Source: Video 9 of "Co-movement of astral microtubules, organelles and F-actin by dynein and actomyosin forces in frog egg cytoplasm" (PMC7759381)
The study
The authors use actin-intact interphase cytoplasmic extract from Xenopus laevis eggs, in thin chambers (about 20 µm deep) between PEG-passivated coverslips, to film microtubule asters grown from artificial microtubule organizing centers (MTOCs: beads coated with an activating anti-Aurora kinase A antibody). They ask how microtubules, organelles and F-actin behave relative to one another.

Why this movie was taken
It is the control condition, with F-actin intact and no inhibitor, for an analysis of organelle transport around single, isolated asters, chosen because they stay in place as they grow. Three panels show the same field: left, microtubules (cyan, tubulin-Alexa Fluor 647, which also labels soluble tubulin); middle, endoplasmic reticulum (ER; red, the membrane dye DiI); right, F-actin (green, Lifeact-GFP). The MTOC is not labelled; it is presumably at the bright center at lower left. The printed clock runs from 3.0 to 10.6 min, counted from warming the sample, when aster growth starts. Scale bar 50 µm.

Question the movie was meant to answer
As an aster grows, do the ER and F-actin change in position or texture, and if so where and when?

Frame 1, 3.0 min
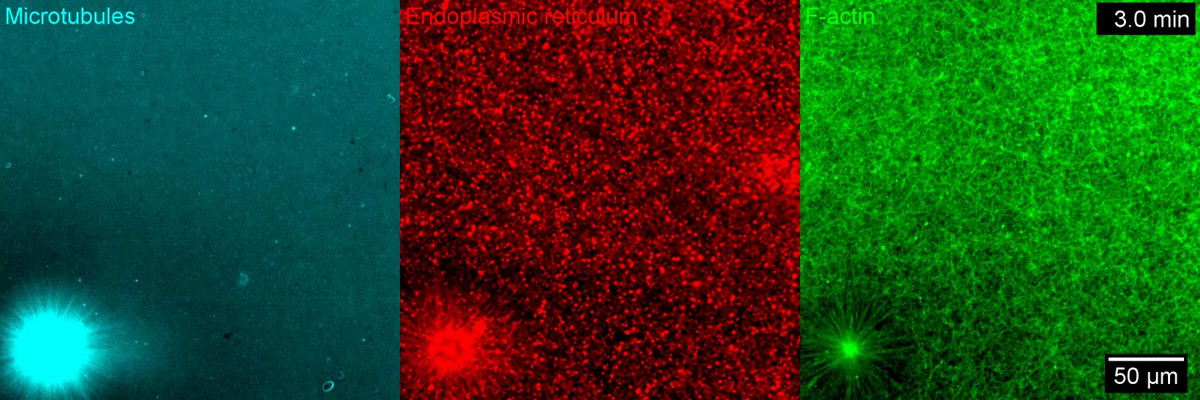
Frog egg cytoplasm organizes its contents with asters, and here one is being rebuilt in undiluted extract. The MTOC nucleates microtubules whose plus ends polymerize outward. In egg asters generally, additional microtubules nucleate away from the center, so the aster expands while staying dense. Dynein, anchored on membranes, can carry ER toward the minus ends at the center, while F-actin forms a contractile, crosslinked gel that could be dragged along or resist. With actin intact and no inhibitor, the movie tests whether ER and F-actin move or reorganize as the aster advances.

At 3.0 min the aster is already established: a dense microtubule core with a fringe of radial bundles reaches roughly 40 µm from the center. ER is concentrated around the center, probably by early dynein transport, but remains scattered puncta across the cytoplasm the aster has not reached. A second ER cluster at the far edge has no visible microtubule counterpart, so its origin is unclear. F-actin is a random mesh far away, but near the MTOC it forms radial fibers around a bright focus, either aligned by microtubules or nucleated there. Tubulin signal is low just outside the aster, perhaps from soluble tubulin depletion, though F-actin is also dimmer there, so uneven illumination could contribute.

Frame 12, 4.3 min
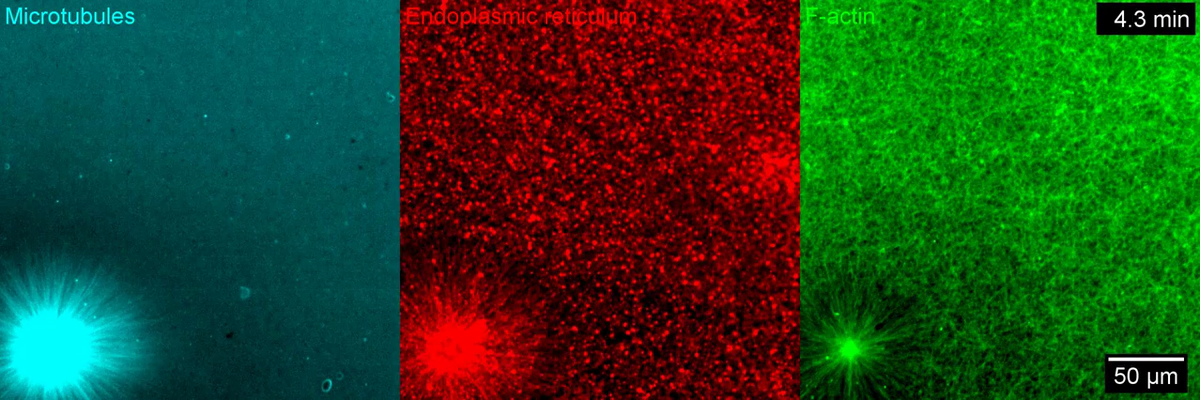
The aster is growing by plus-end polymerization. Its microtubule fringe advances about 20 µm, to roughly 65 µm from the center, or about 15-20 µm/min, a little below the 20-22 µm/min reported for other egg-extract asters [PMC5207775]. Its saturated core widens too, so polymer is still being added near the MTOC. Tubulin-bright specks that the front overtakes stay almost in place, which favors microtubules elongating or nucleating through the cytoplasm over bulk outward flow of the gel.

The ER responds where microtubules arrive. Scattered puncta give way to radial streaks, the hollow at the center fills in, and dark gaps open near the aster's edge. ER texture at the edge creeps toward the MTOC, by about 0.5 µm/min on average, while ER farther out stays still and scattered. Inward transport, probably by dynein, has therefore begun, alongside alignment along microtubules.

F-actin does not creep inward at the edge. Its radial fibers lengthen around a stationary focus that grows brighter and larger, roughly doubling in bright area, while the distant mesh remains random. Microtubules probably align or bundle existing filaments, and local assembly could feed the focus. The far ER cluster persists, still without visible microtubules.

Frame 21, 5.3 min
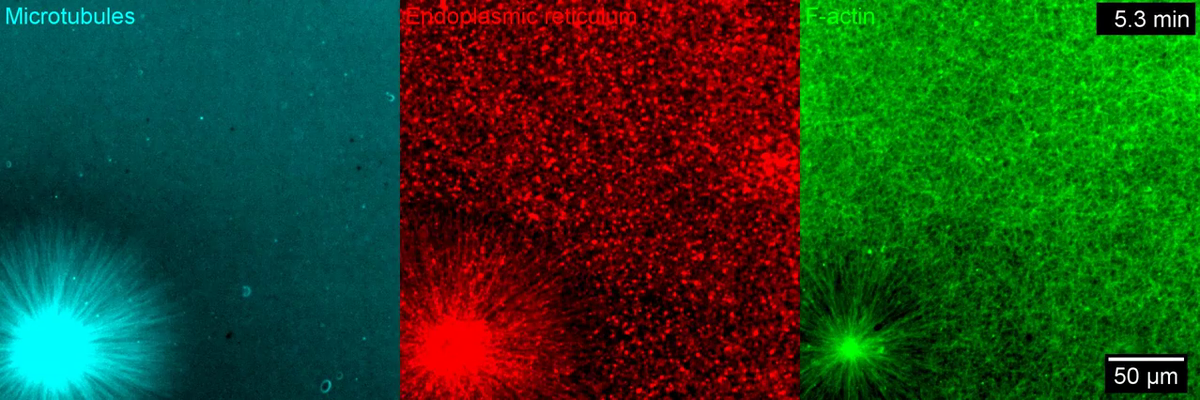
The aster keeps expanding: its microtubule fringe moves from about 65 to 80 µm from the MTOC, roughly 17 µm/min. Tubulin-bright specks ahead of the front hardly shift, so microtubules are growing into the cytoplasm without pushing it outward. The saturated microtubule core stops widening and holds its size while the fringe fills out, so addition of polymer near the MTOC is now balanced by loss or turnover.

The ER continues to gather. Its saturated central mass widens from about 19 to 23 µm in radius, while the puncta newly reached by microtubules become radial streaks and a sparse zone moves outward with the aster's edge. ER texture in that zone shifts inward by 0.5-0.8 µm/min, and the ER beyond it does not. Central gain with no matching gain in microtubules strengthens the case for inward transport, probably by dynein, though saturation hides the true amounts.

F-actin's radial fibers also lengthen, with dark gaps between them, and its focus keeps growing by about a quarter in area, more modestly than the ER mass. Yet actin texture at the edge does not shift inward and the distant mesh stays random. The growing focus could reflect local assembly as easily as delivery.

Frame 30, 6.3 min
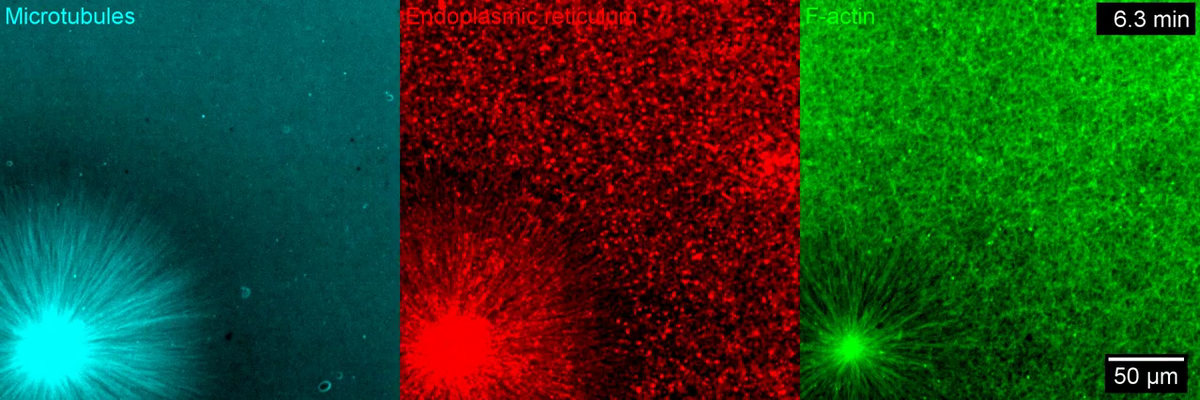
The aster expands faster, its plus ends advancing from about 80 to 100 µm from the MTOC, now a little over 20 µm/min. Growth that does not slow over a widening perimeter fits nucleation away from the MTOC, though individual microtubules cannot be resolved here. The saturated microtubule core begins to shrink, perhaps as polymer density near the MTOC falls, while most specks beyond the front stay put.

The ER is being remodeled as a wave that follows this front. Puncta that lay just outside the aster a minute ago are now radial streaks, and the thinned zone has moved outward with the edge. ER texture at the leading edge now creeps inward by about 1 µm/min, with some patches several times faster, while ER beyond it is still. Behind the thinned zone the ER signal rises above its level before the aster arrived, so the interior is refilled as well as streaked. The central ER mass enlarges again, consistent with continued inward delivery, probably by dynein.

F-actin's radial fibers and the gaps between them also spread outward. Its focus grows by about a third in area and brightens, but actin texture at the front shows no inward shift and the distant mesh remains random. Actin is thus being reorganized, and perhaps assembled, in place.

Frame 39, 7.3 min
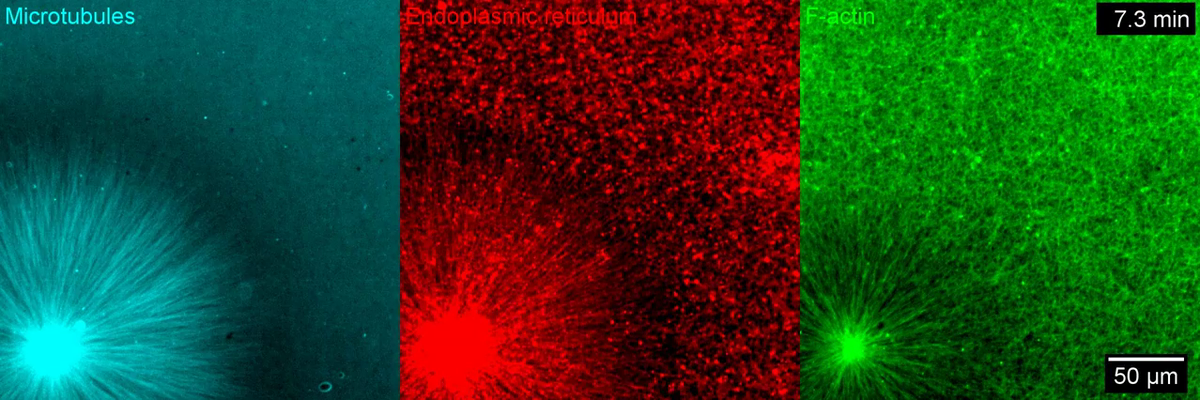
The aster accelerates, its plus ends advancing from about 100 to 125-130 µm from the MTOC, or roughly 26 µm/min. Most tubulin-bright specks inside stay put or drift outward only a few micrometres, so polymerization and nucleation, rather than expansion of the gel, must account for nearly all the advance. One speck behaves differently: as the front reaches it, it runs about 15 µm toward the MTOC while a speck and a dark particle beside it hold still, suggesting capture by a motor, perhaps dynein. The low-tubulin halo travels with the front, which argues against fixed uneven illumination and favors soluble tubulin depletion.

The ER wave keeps pace: newly reached puncta become radial streaks, and a sparser ER band stands out around the leading edge. ER texture there creeps inward by about 1 µm/min, and about a tenth of the patches move faster than 3 µm/min, as if captured where microtubules first arrive. The saturated central mass widens again, from about 26 to 29 µm in radius, as the microtubule core shrinks.

F-actin's radial fibers and gaps extend too, but to only about 85-95 µm, behind the microtubule front. This lag suggests actin rearranges after microtubules arrive. Its focus becomes distinctly larger, by about a third in area, yet actin at the front barely moves, so local assembly is a likely source.

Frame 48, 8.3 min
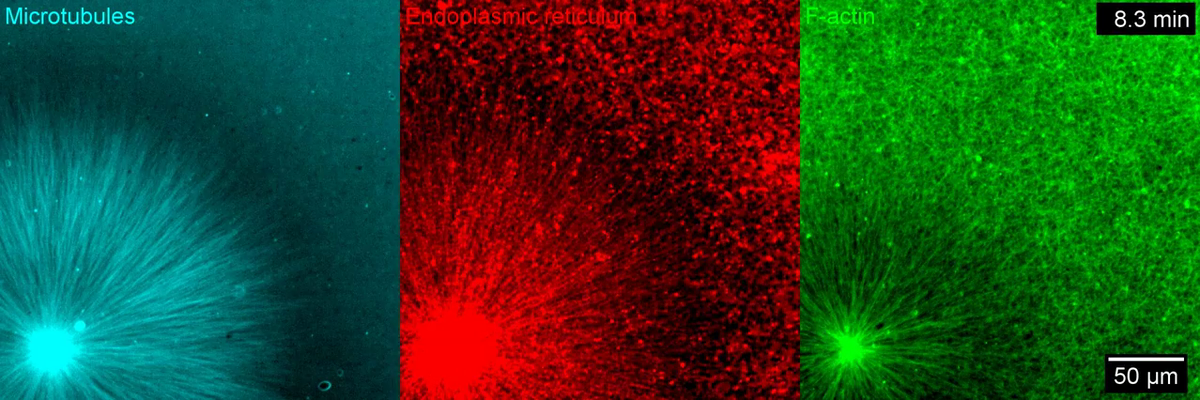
The aster keeps enlarging by polymerization, with its plus ends advancing from about 128 to 155 µm from the MTOC, or roughly 27 µm/min. Its saturated microtubule core shrinks again, and a less dense ring appears just outside it, with denser microtubules farther out, so growth and nucleation now favor the outer aster. Most tubulin-bright specks inside stay put, but the one that was already running inward moves about 8 µm more toward the MTOC within some 20 s, then stops. Such independent movement among stationary neighbors suggests motor-driven transport, perhaps by dynein, rather than flow of the whole gel.

The ER wave still follows the front: newly reached puncta become radial streaks and the sparse band shifts outward, its texture slipping inward past the actin by about 0.5 µm/min. The central mass still widens, to about 32 µm in radius. A large ER clump well inside hardly moves, so interior ER is at least partly held back, by tethering or opposing motors, for example.

F-actin's radial fibers lengthen to about 105-115 µm, still behind the microtubules. Its focus grows further and is now the largest so far, over five times its bright area at 3.0 min. With no inward creep of actin at the front, this gain probably comes mainly from local assembly. Distant actin remains a random mesh, with no sign of bulk contraction.

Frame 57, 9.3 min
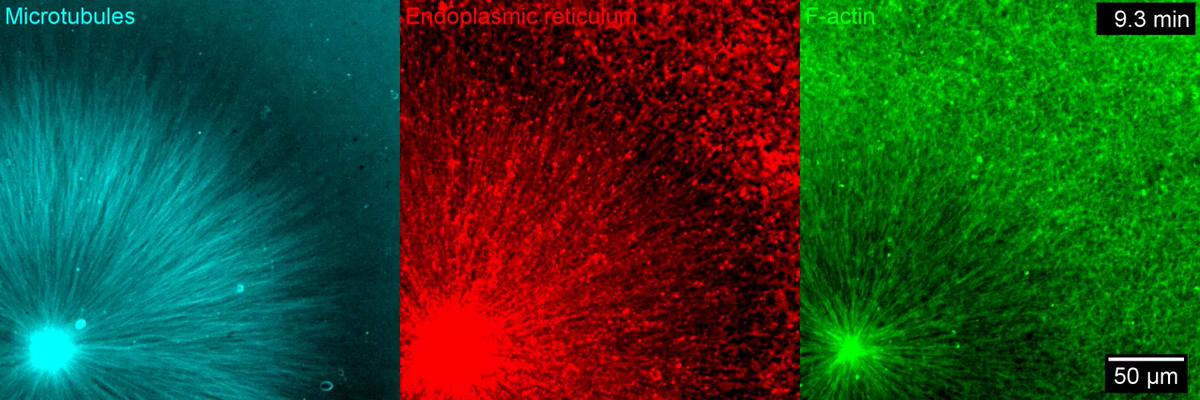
The aster is still expanding by polymerization, its plus ends advancing from about 155 to 180-185 µm from the MTOC, while the microtubule-poor ring around its core deepens and the denser band moves outward. As the sparse outer edge reaches it, a tubulin-bright speck moves inward by roughly 12 µm in steps, while a nearby dark particle and interior specks stay put. This second case of selective inward movement again favors motor-driven transport, perhaps by dynein, over flow of the whole gel.

The ER wave advances too: radial streaks extend into the former puncta zone, and the sparse band moves toward the far ER cluster, whose near side begins to thin. ER texture at the front again creeps inward by about 1 µm/min, while ER well inside moves much less. The saturated central mass widens further, although its brightness cannot report how much ER arrives.

F-actin's radial fibers and gaps now reach about 125-135 µm, roughly where the microtubule front stood two minutes ago. Actin is falling farther behind than before, so it may reorganize only once microtubules become dense enough, though sparse early fibers could go undetected. Its focus stops growing and begins to shrink, while actin thins at 80-160 µm without visibly moving inward, which points to turnover more than transport. The distant mesh remains random.

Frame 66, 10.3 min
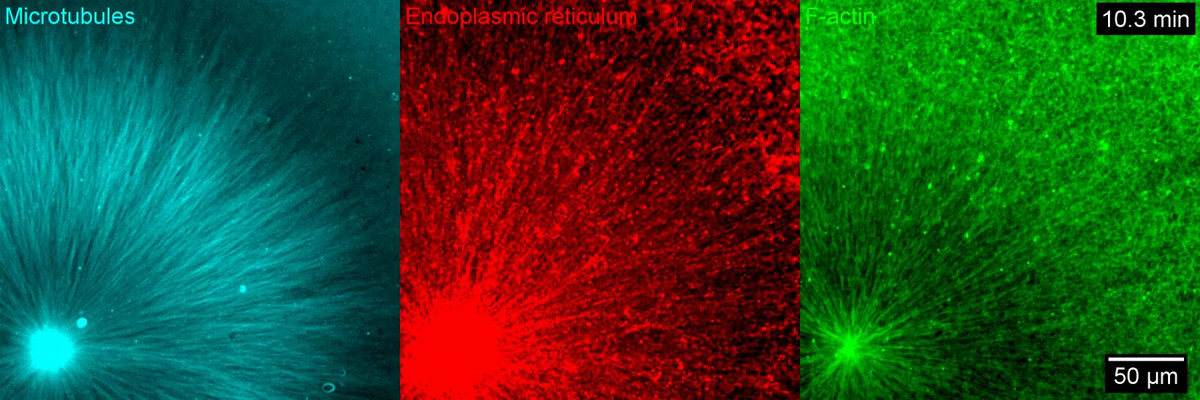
The aster continues its rapid expansion, its plus ends advancing from about 180-185 to roughly 210 µm from the MTOC, while its saturated core shrinks only slightly. Microtubules keep thinning just outside that core and are now densest around 130 µm. Most interior specks and a dark particle just inside the front shift only 2-3 µm, in differing directions. A faint clump at the front tumbles and drifts about 6 µm, so polymerization and nucleation still explain the advance better than gel flow does.

The ER wave now reaches the near flank of the far cluster, which thins and turns streaky as the sparse band arrives, while the cluster's core stays in place. Membranes on that flank are probably being captured and carried inward by dynein, although loss from focus is possible. The saturated central mass widens to about 38 µm in radius, and the streaked interior is now brighter than before the aster reached it.

F-actin's radial texture spreads to roughly 145-150 µm, farther behind the microtubules than before, and small bright actin spots stand out among the fibers. Its focus shrinks sharply, to about half its area a minute earlier, while its fibers spread, and interior actin drifts slightly outward if at all. The distant mesh stays largely random, so actin is being rearranged without following ER inward.

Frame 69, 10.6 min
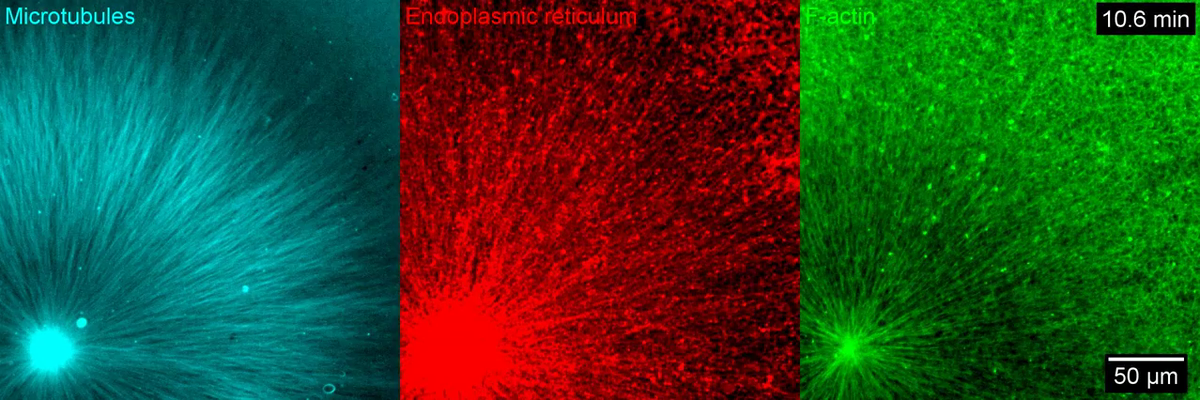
The aster is still growing when the movie ends. In about 20 s its microtubule fringe fills in and lengthens by roughly 8-10 µm, matching the fast pace of the last few minutes. Most specks inside it shift no more than 2-3 µm, and the faint clump at the front turns almost in place, so polymerization again advances through a nearly stationary gel.

ER streaks and the sparse band remain just behind and around this front. The core of the far cluster persists, so its clearing is incomplete. F-actin keeps its radial texture inside and random mesh outside, and its focus dims a little more.

Over the whole movie, then, ER and actin respond differently to microtubules. ER aligns, thins and creeps inward at the advancing edge, by about 1 µm/min and only briefly at each place, and its central mass widens throughout, as expected for dynein transport, though dynein was not tested here. F-actin reorganizes later. Its focus grows until about 8.3 min and then fades, while actin at the edge shows no clear inward motion, so its central gain more likely reflects local assembly and turnover. ER therefore moves through or past actin rather than dragging the whole network inward.

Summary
An MTOC grows an aster that organizes the surrounding egg cytoplasm. Its visible microtubule front advances from about 45 µm at 3.0 min to roughly 215-220 µm by 10.6 min, speeding up from about 15-20 to 27-28 µm/min. Most specks inside stay nearly in place, so polymerization and nucleation, not outward gel flow, probably drive this growth.

The ER responds as microtubules arrive: scattered puncta become radial streaks, and a sparse zone travels with the front. ER texture in that zone slips inward by about 1 µm/min for a minute or two, then slows. Two tubulin-bright specks run inward by 12-25 µm as the front's edge passes, beside neighbors that do not move. The saturated central ER mass widens throughout, from about 14 to 38 µm in radius, while the microtubule core shrinks after about 5.3 min. Dynein is the likely motor but was not tested in this movie.

F-actin forms radial fibers near the MTOC from the start. Their outer limit trails the microtubules increasingly, at about 85-95 µm at 7.3 min and 145-150 µm at 10.3 min. Its focus grows until about 8.3 min, then shrinks. Actin at the front shows no clear inward motion, so ER slips through or past it.

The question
Yes for the ER: it changes texture and position. It becomes streaked inside the aster, thins and moves inward around the advancing edge (3.0 to 10.6 min, fastest at 5.3-7.3 and 8.3-9.3 min) and enriches centrally. Ahead of the front it stays in place. F-actin clearly changes texture, from random mesh to radial fibers, some tens of micrometres behind the microtubule front (7.3 and 9.3 min). Its density changes too: signal within 40 µm of the MTOC nearly doubles by 9.3 min while actin at 80-120 µm thins by about a quarter. Because its texture hardly moves, assembly and turnover explain this better than transport, although individual filaments cannot be followed. Saturation hides central ER amounts, and membrane brought from other depths could add to the interior gain. In the study's companion movies, ER at the front moves roughly ten times faster when F-actin is fragmented, and central ER accumulation is lost when dynein is also inhibited. Intact actin therefore probably restrains dynein-driven ER transport here.

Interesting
1. Microtubules become sparser just outside the shrinking core from about 8.3 min, leaving a denser band near 130 µm by 10.3 min. The MTOC may nucleate less or release microtubules while outer nucleation continues. The pattern is clear, its cause uncertain; EB1 comet tracking and gamma-tubulin imaging would map growth and nucleation.

2. A tubulin-poor halo precedes the front throughout. The aster may consume soluble tubulin faster than diffusion replaces it. I am moderately confident, since the halo travels, but displaced material could contribute. An inert fluorescent dextran would control for exclusion; added tubulin should weaken depletion.

3. ER beyond the aster coarsens steadily from the start, with puncta growing by about a fifth and becoming fewer by 9.3 min, before visible microtubules reach it. Membranes may be fusing or clustering independently of the aster. In a companion movie with actin fragmented, similar coarsening occurs even with dynein inhibited. Confidence is moderate, because slow focus change could contribute. Imaging extract without MTOCs, with fusion inhibited and at several depths, would test this.

